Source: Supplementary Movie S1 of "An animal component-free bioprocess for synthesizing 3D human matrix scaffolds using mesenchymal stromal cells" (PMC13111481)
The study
The authors grow human mesenchymal stromal cells (MSCs) in chemically defined, animal component-free medium, remove the cells with ammonium hydroxide and detergent, and examine the extracellular matrix left behind, as spheroids or as adherent sheets.

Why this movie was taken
It belongs to the recellularization test. Unfixed, decellularized sheets made by umbilical cord MSCs were labelled with anti-fibronectin antibody. New umbilical cord MSCs (pooled from three donors), prestained with Calcein Green AM, a live-cell dye, were added and incubated overnight, then filmed in a stage-top incubator on an inverted microscope with a 20x objective. Images were taken every 5 s over 2 min (25 frames). Single panel; printed scale bar 100 µm; no clock. The file has no caption. The related figure shows cells in orange and fibronectin in white, but the movie's colours may differ: the fibrous signal here is red-orange and there is a fainter grey signal, so the colour assignment is uncertain.

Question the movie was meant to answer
How do newly added cells and the fibronectin matrix behave relative to each other over two minutes?

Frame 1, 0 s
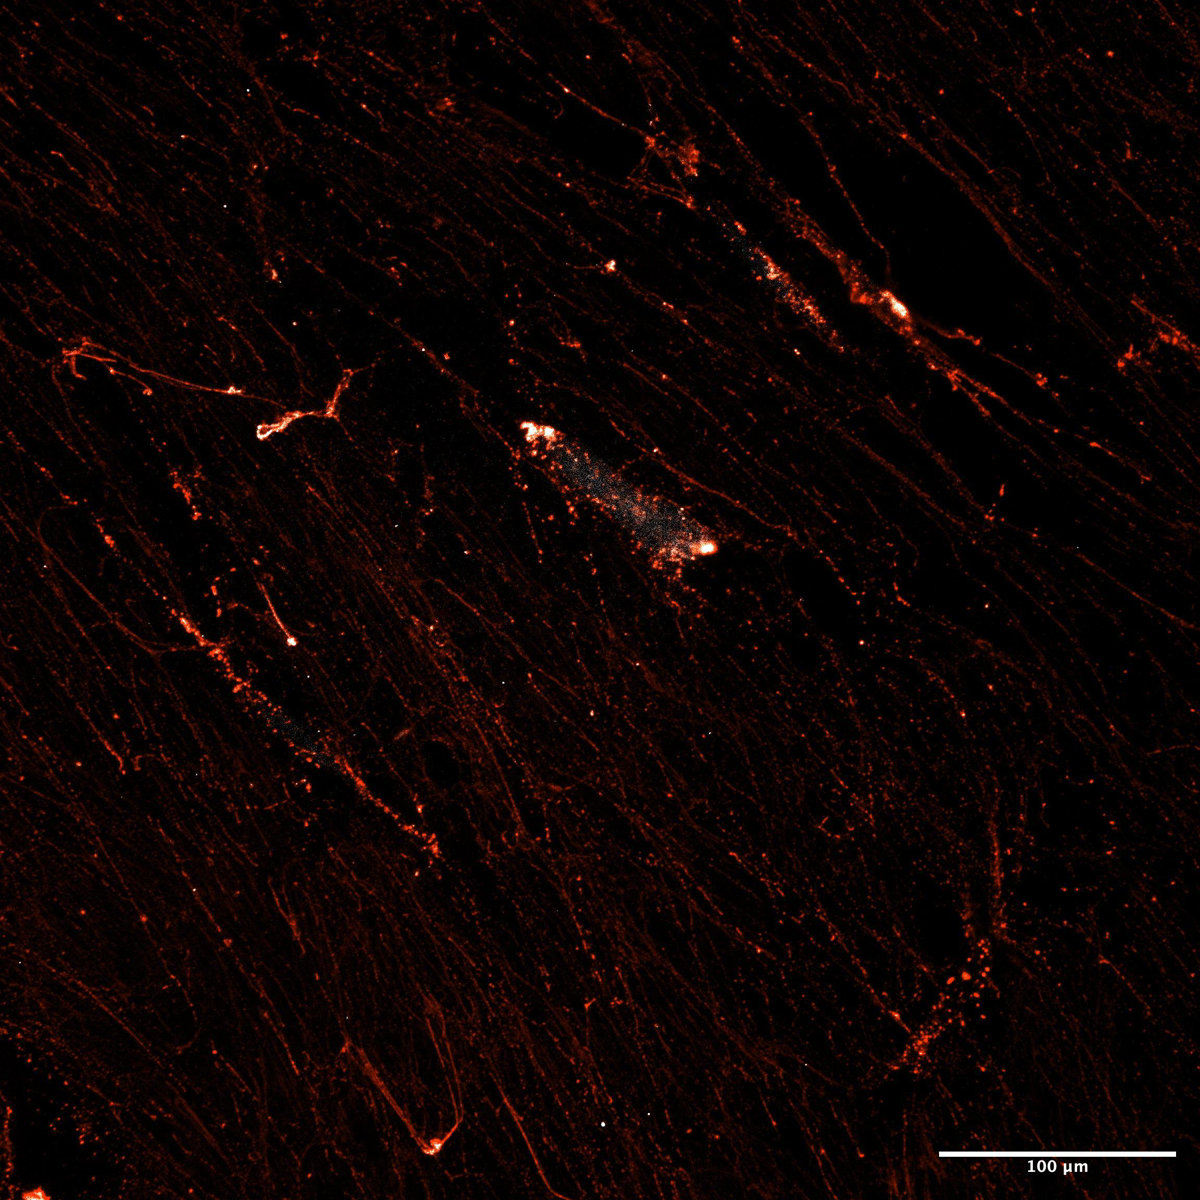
The system is a fibronectin matrix without its makers, now being reoccupied by living cells. The original umbilical cord MSCs assembled fibronectin into fibrils and were then removed. Because the antibody was applied before reseeding, it marks this old matrix, including any pieces the new cells have since moved, but not fibronectin they secrete themselves. In other work, MSCs and fibroblasts grip fibronectin mainly through α5β1 integrin, pull on it with actomyosin, and can cut it or take it up by endocytosis. The movie asks how much of this shows within two minutes.

Most fibrils still run parallel, probably preserving the alignment of the cells that laid them down. I read the faint grey signal as calcein, so the spindle about 90 µm long near the centre is a living new MSC, lying along the fibrils. Fibronectin is massed at both its ends and dotted over its body, which suggests overnight gathering, with some puncta perhaps internalized; one optical view cannot separate inside from surface. Two dimmer, puncta-studded cells probably lie to either side of it. Elsewhere, fibrils are bunched, bent into hooks or bordered by fibronectin-poor gaps, consistent with cell pulling, although decellularization could also have torn the sheet. A still frame cannot show which forces are active now.

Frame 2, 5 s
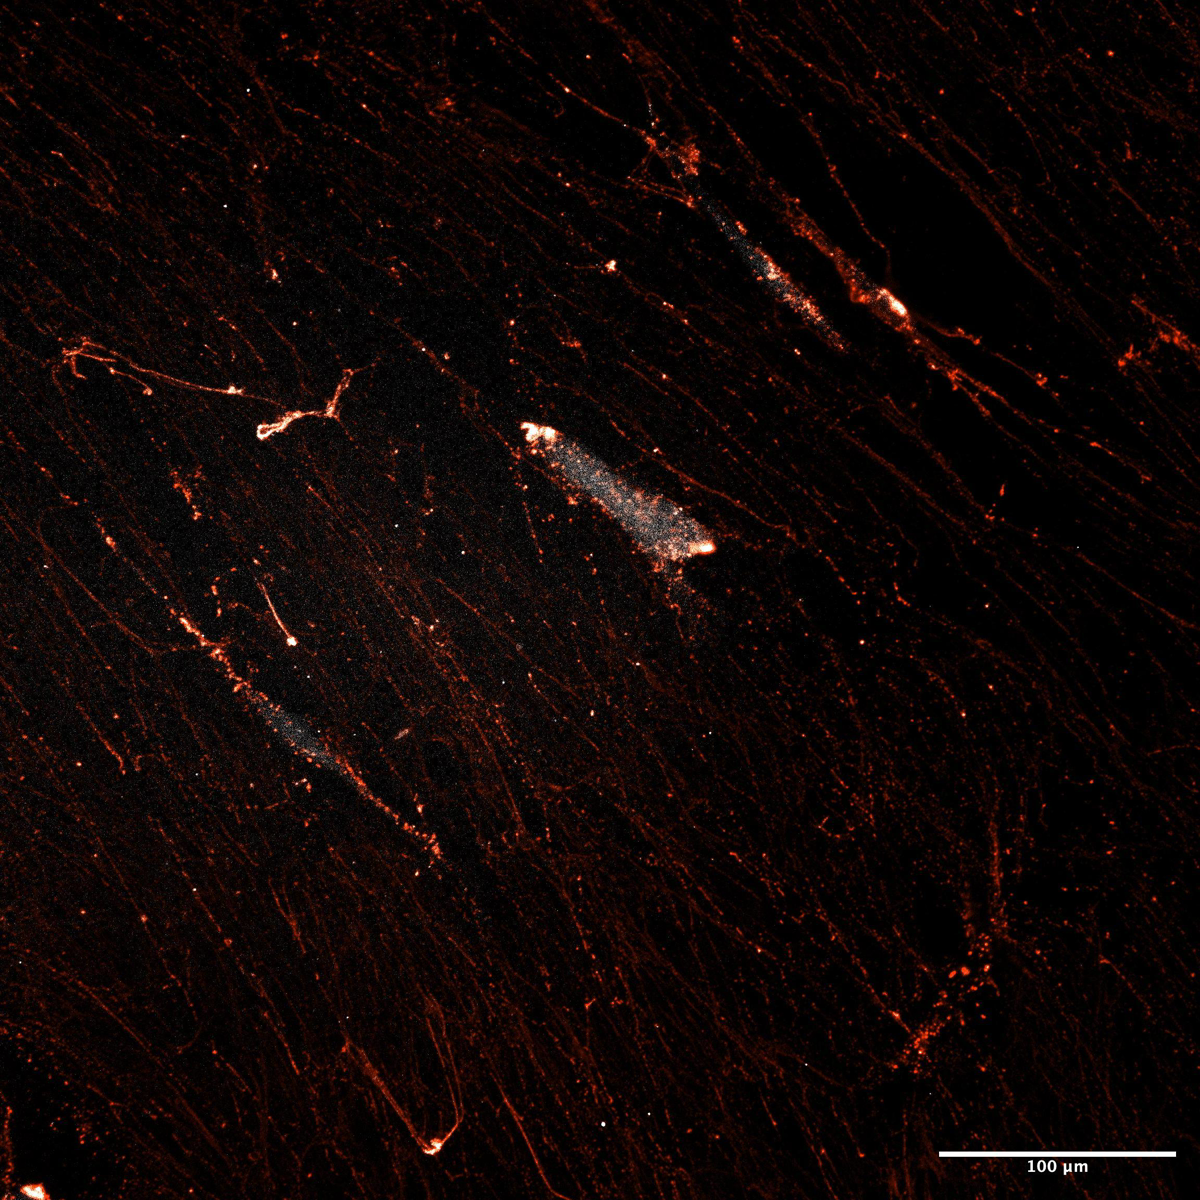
Most of the fibronectin sheet holds its position over these 5 s, but matrix handling is already under way at two sites. In a branched cluster of puncta about 250 µm from the central MSC, the largest clumps travel about 2 µm along the branch. The dense mass on the thick bundle beyond the right-hand MSC slides about 1 µm along it, while the strand beyond stays fixed. At 10 to 25 µm per minute this is faster than MSCs usually crawl, so it is more likely transport or retraction of a cell process than migration. No calcein shows at either site, so any cell there is unconfirmed. The caps on the central MSC keep their places.

Calcein rises more than twofold in all three cells at once, as does the haze between them, while fibronectin outside the haze keeps its brightness and sharpness. That points to a change in calcein excitation or detection, not a refocus or a cell response.

The brighter signal strengthens the guess that the two puncta-studded flankers are living MSCs lying along the fibrils. The central cell is now clearly wedge-shaped, which suggests front-to-rear polarity without saying which end leads.

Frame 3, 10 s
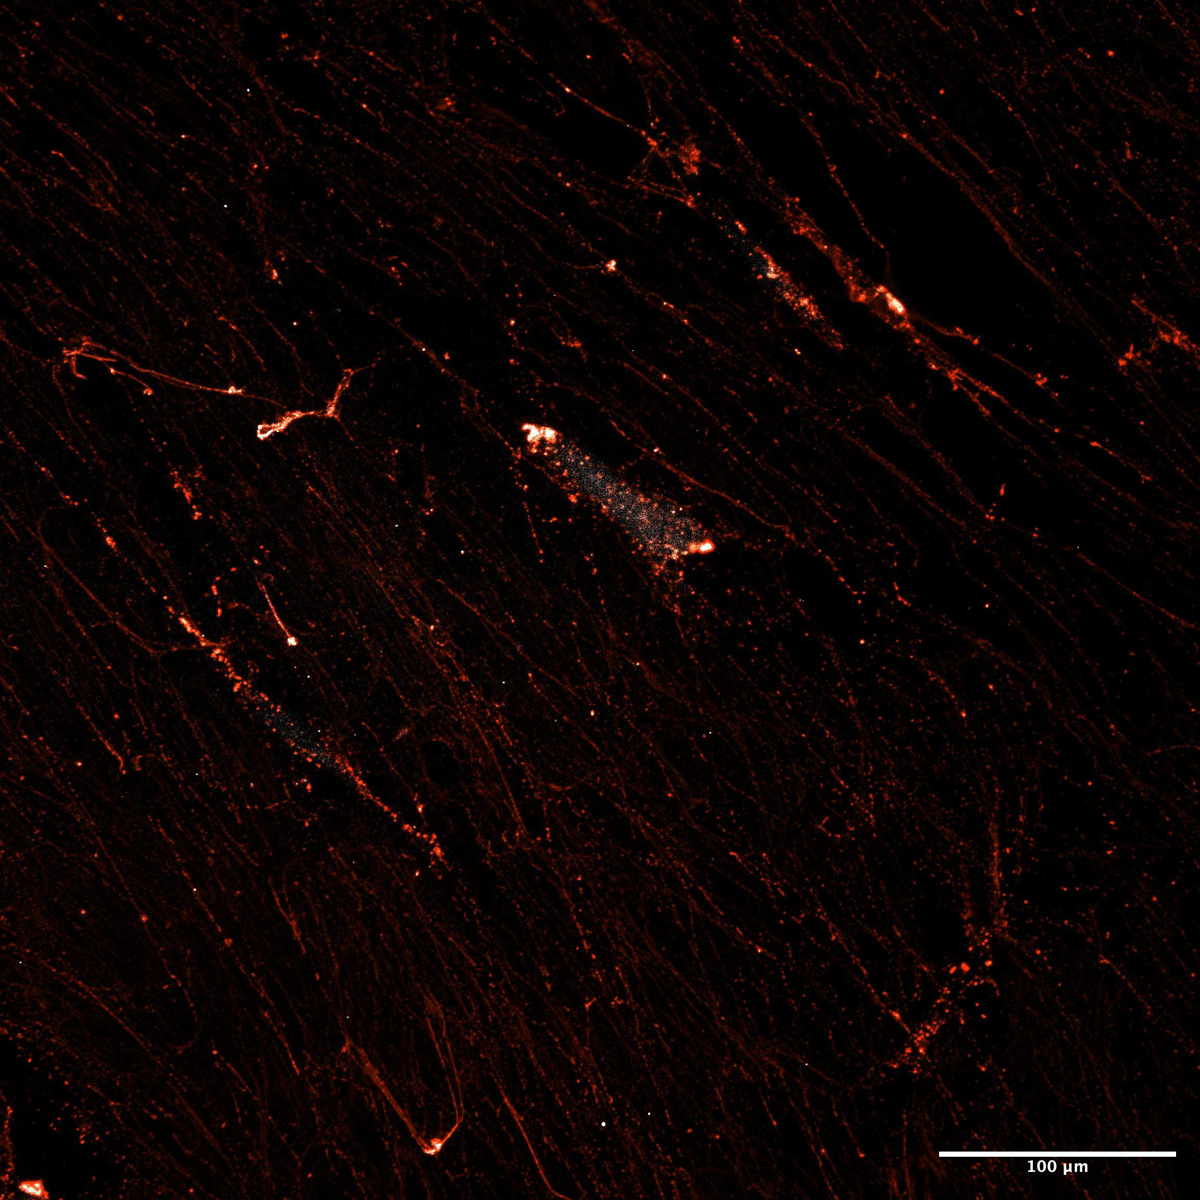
Fibronectin keeps moving at separate sites while the central MSC is still quiet. The clumps in the distant branched cluster advance another 1 to 2 µm along their branch, and the mass on the right-hand bundle slides about 1 µm further in the same direction. Puncta on the lower half of the right-hand MSC also shift by about 1 µm along its axis, the same way as the bundle mass. The central cell's caps move by no more than about 1 µm, and most fibrils do not move at all, so these are local displacements and not drift of the sheet.

Calcein falls back in all three cells together and the haze between them clears. Dye lost through a damaged membrane would not behave this way, which supports a detection change at 5 s; the calcein that remains is consistent with intact membranes.

Fibronectin puncta now stand out over the central MSC. On the left-hand cell, beaded fibronectin runs about 200 µm in all, well beyond the roughly 50 µm of calcein-filled body at its middle. The beads probably follow thin processes at either end, too slender to hold detectable dye. Alternatively, the cell lies on an older, fragmented bundle; beads moving with the cell would favour the first reading.

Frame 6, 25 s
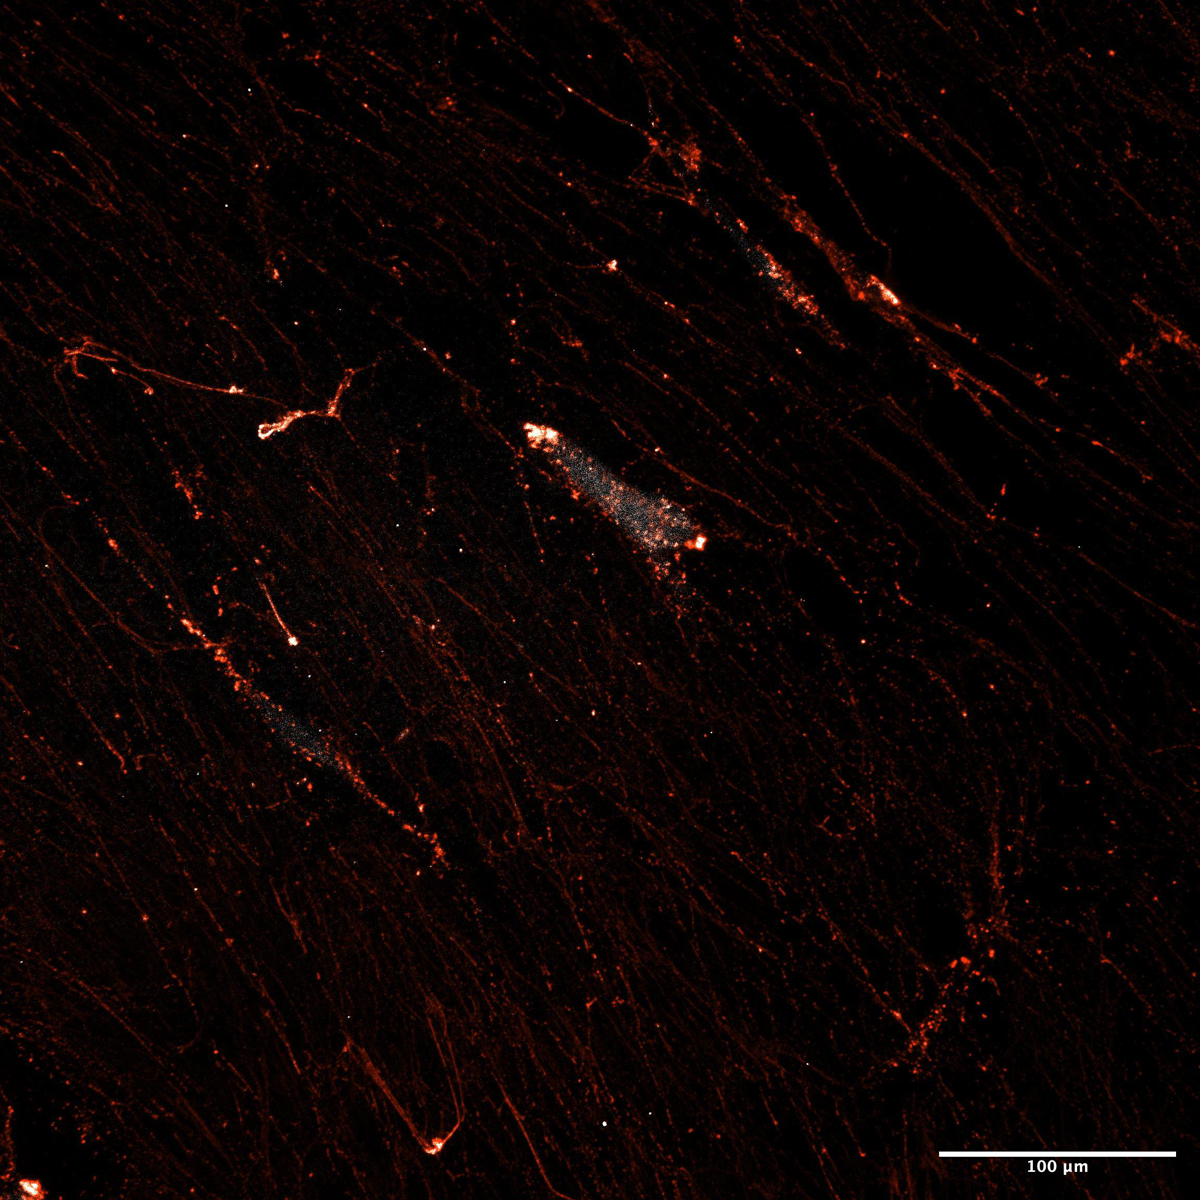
The central MSC now joins in, drawing matrix toward its body at the broad end. Its fibronectin cap moves 2 to 3 µm inward and changes from an elongated streak to a compact knot, stepwise over 15 s. The narrow-end cap shifts only about 0.5 µm and most neighbouring fibrils stay put, so this is local remodelling and not crawling of the whole cell. A retracting edge, or actomyosin pulling through integrins, is the likely cause; rotation of a loosely held clump could contribute. Just beyond this edge a short row of puncta begins to line up, perhaps along a thin margin without visible calcein.

The dense mass on the right-hand bundle slides 4 to 5 µm, about 18 µm per minute. The strand behind it is still, but puncta along the bundle ahead move the same way by 2 to 5 µm. A long structure is therefore shortening together, as a thin cell process would if it were retracting; no calcein identifies one. The clumps in the distant branched cluster advance another 2 to 4 µm.

Calcein rises again in all cells at 15 s and then holds, which looks like detection settling, not a physiological change.

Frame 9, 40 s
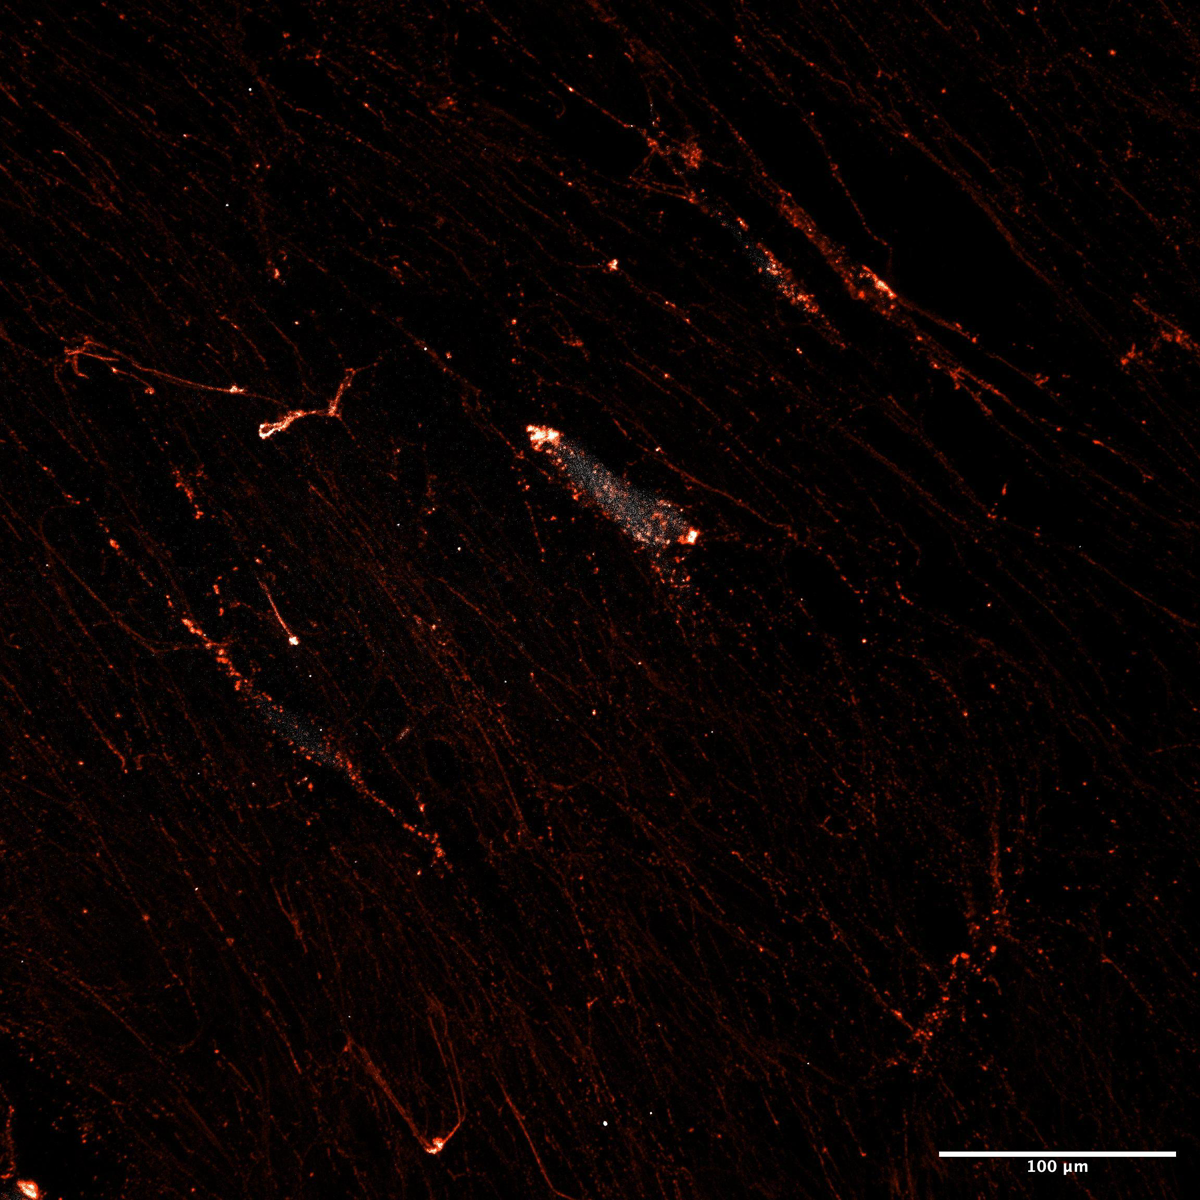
The central MSC is most likely pulling in its broad end and carrying gripped fibronectin with it. The compact knot travels another 4 µm toward the narrow end, advancing at each step, and the calcein-filled margin beside it retreats as well. The narrow-end cap creeps about 1 µm the other way, so the cell is shortening, mainly from the broad end. Continued travel makes simple rotation of the clump less likely. Actomyosin contraction with release of broad-end adhesions would fit. The row of puncta just beyond this edge does the opposite: it lengthens, curves and moves 1 to 2 µm outward. A thin, calcein-poor margin may be extending there while actin flow carries the knot inward, so protrusion and pulling could be happening at the same end.

On the right-hand bundle, the dense mass slips another 4 µm, past a spot that moves less than 1 µm, and puncta along the bundle ahead follow by 3 to 4 µm. This shared, selective movement suggests active transport or retraction, but its carrier remains unidentified. In the distant branched cluster, clumps at the lower end now move about 4 µm along the branch. The left-hand MSC's beads shift by about 1 µm at most, leaving their relationship to the cell open.

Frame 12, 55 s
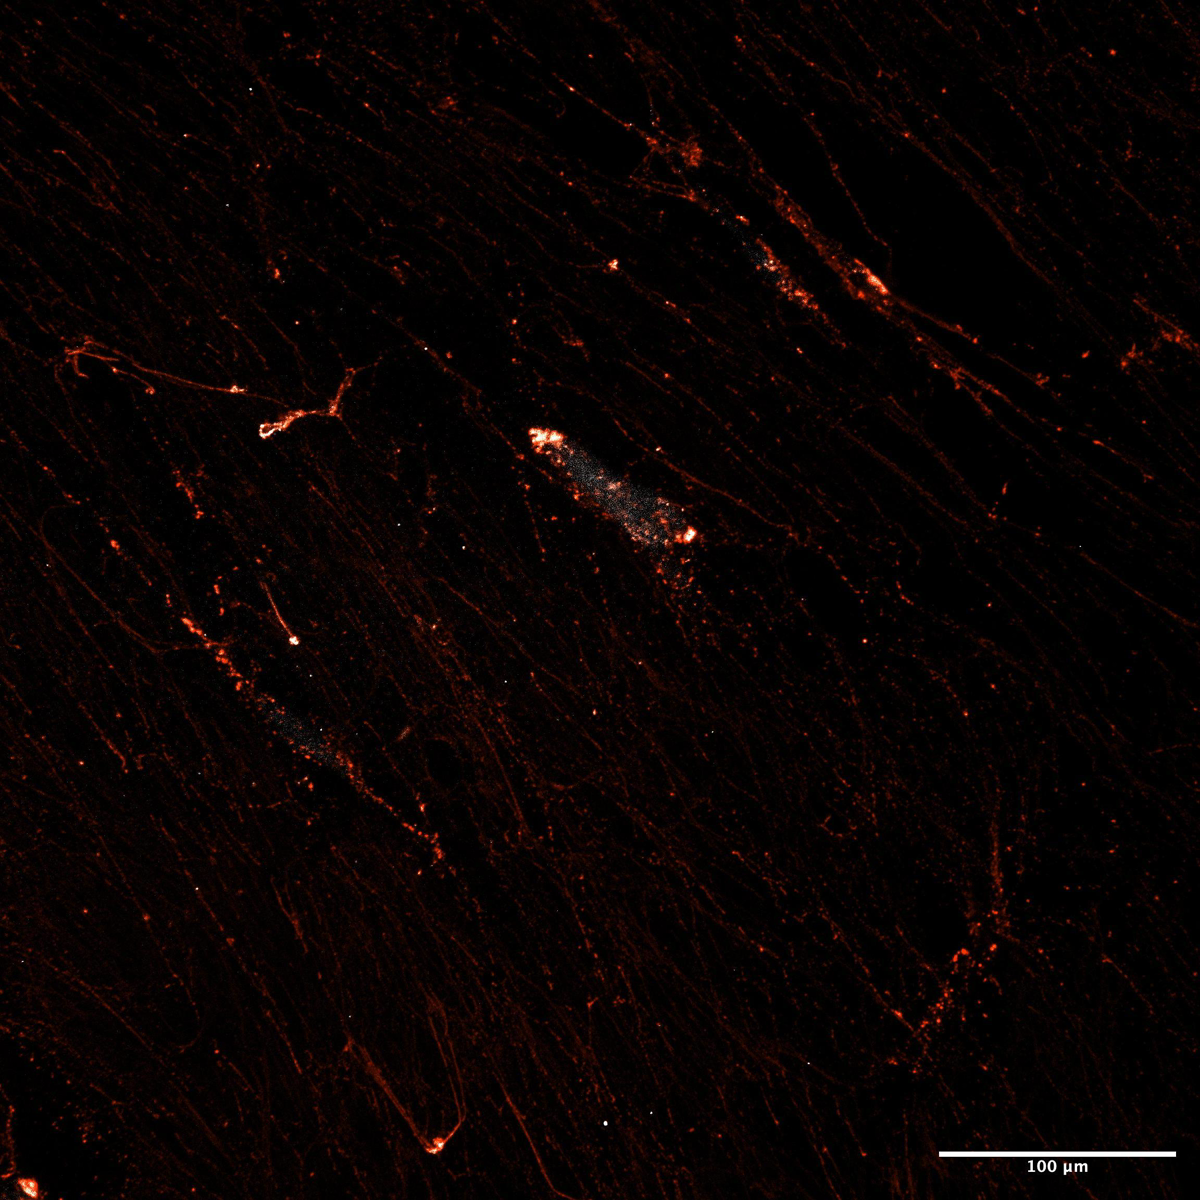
The central MSC is still drawing in its broad end, but more slowly. Its fibronectin knot moves only about 1 µm further toward the body in 15 s, less than a third of the earlier rate. Slowing would fit rising resistance, as slack is taken up in the cortex and attached matrix, or contraction that comes in pulses. The curved row of puncta beyond this edge holds its new outward position.

The narrow-end cap shifts about 1 µm inward as a whole, continuing its slow creep. Contraction is therefore probably loading both ends, with the narrow end yielding much less.

On the right-hand bundle, the dense mass slides nearly another 4 µm in the same direction, while the strand behind it holds. Its steadier progress suggests a pull independent of the central cell. The right-hand MSC is now active too: puncta along its body slide about 2 µm the same way, while those at its lower tip stay fixed, as if the body were being drawn away from an anchored tail. In the distant branched cluster, the lower clumps speed up to about 6 µm in this interval. The left-hand MSC's beads move by about 1 µm or less.

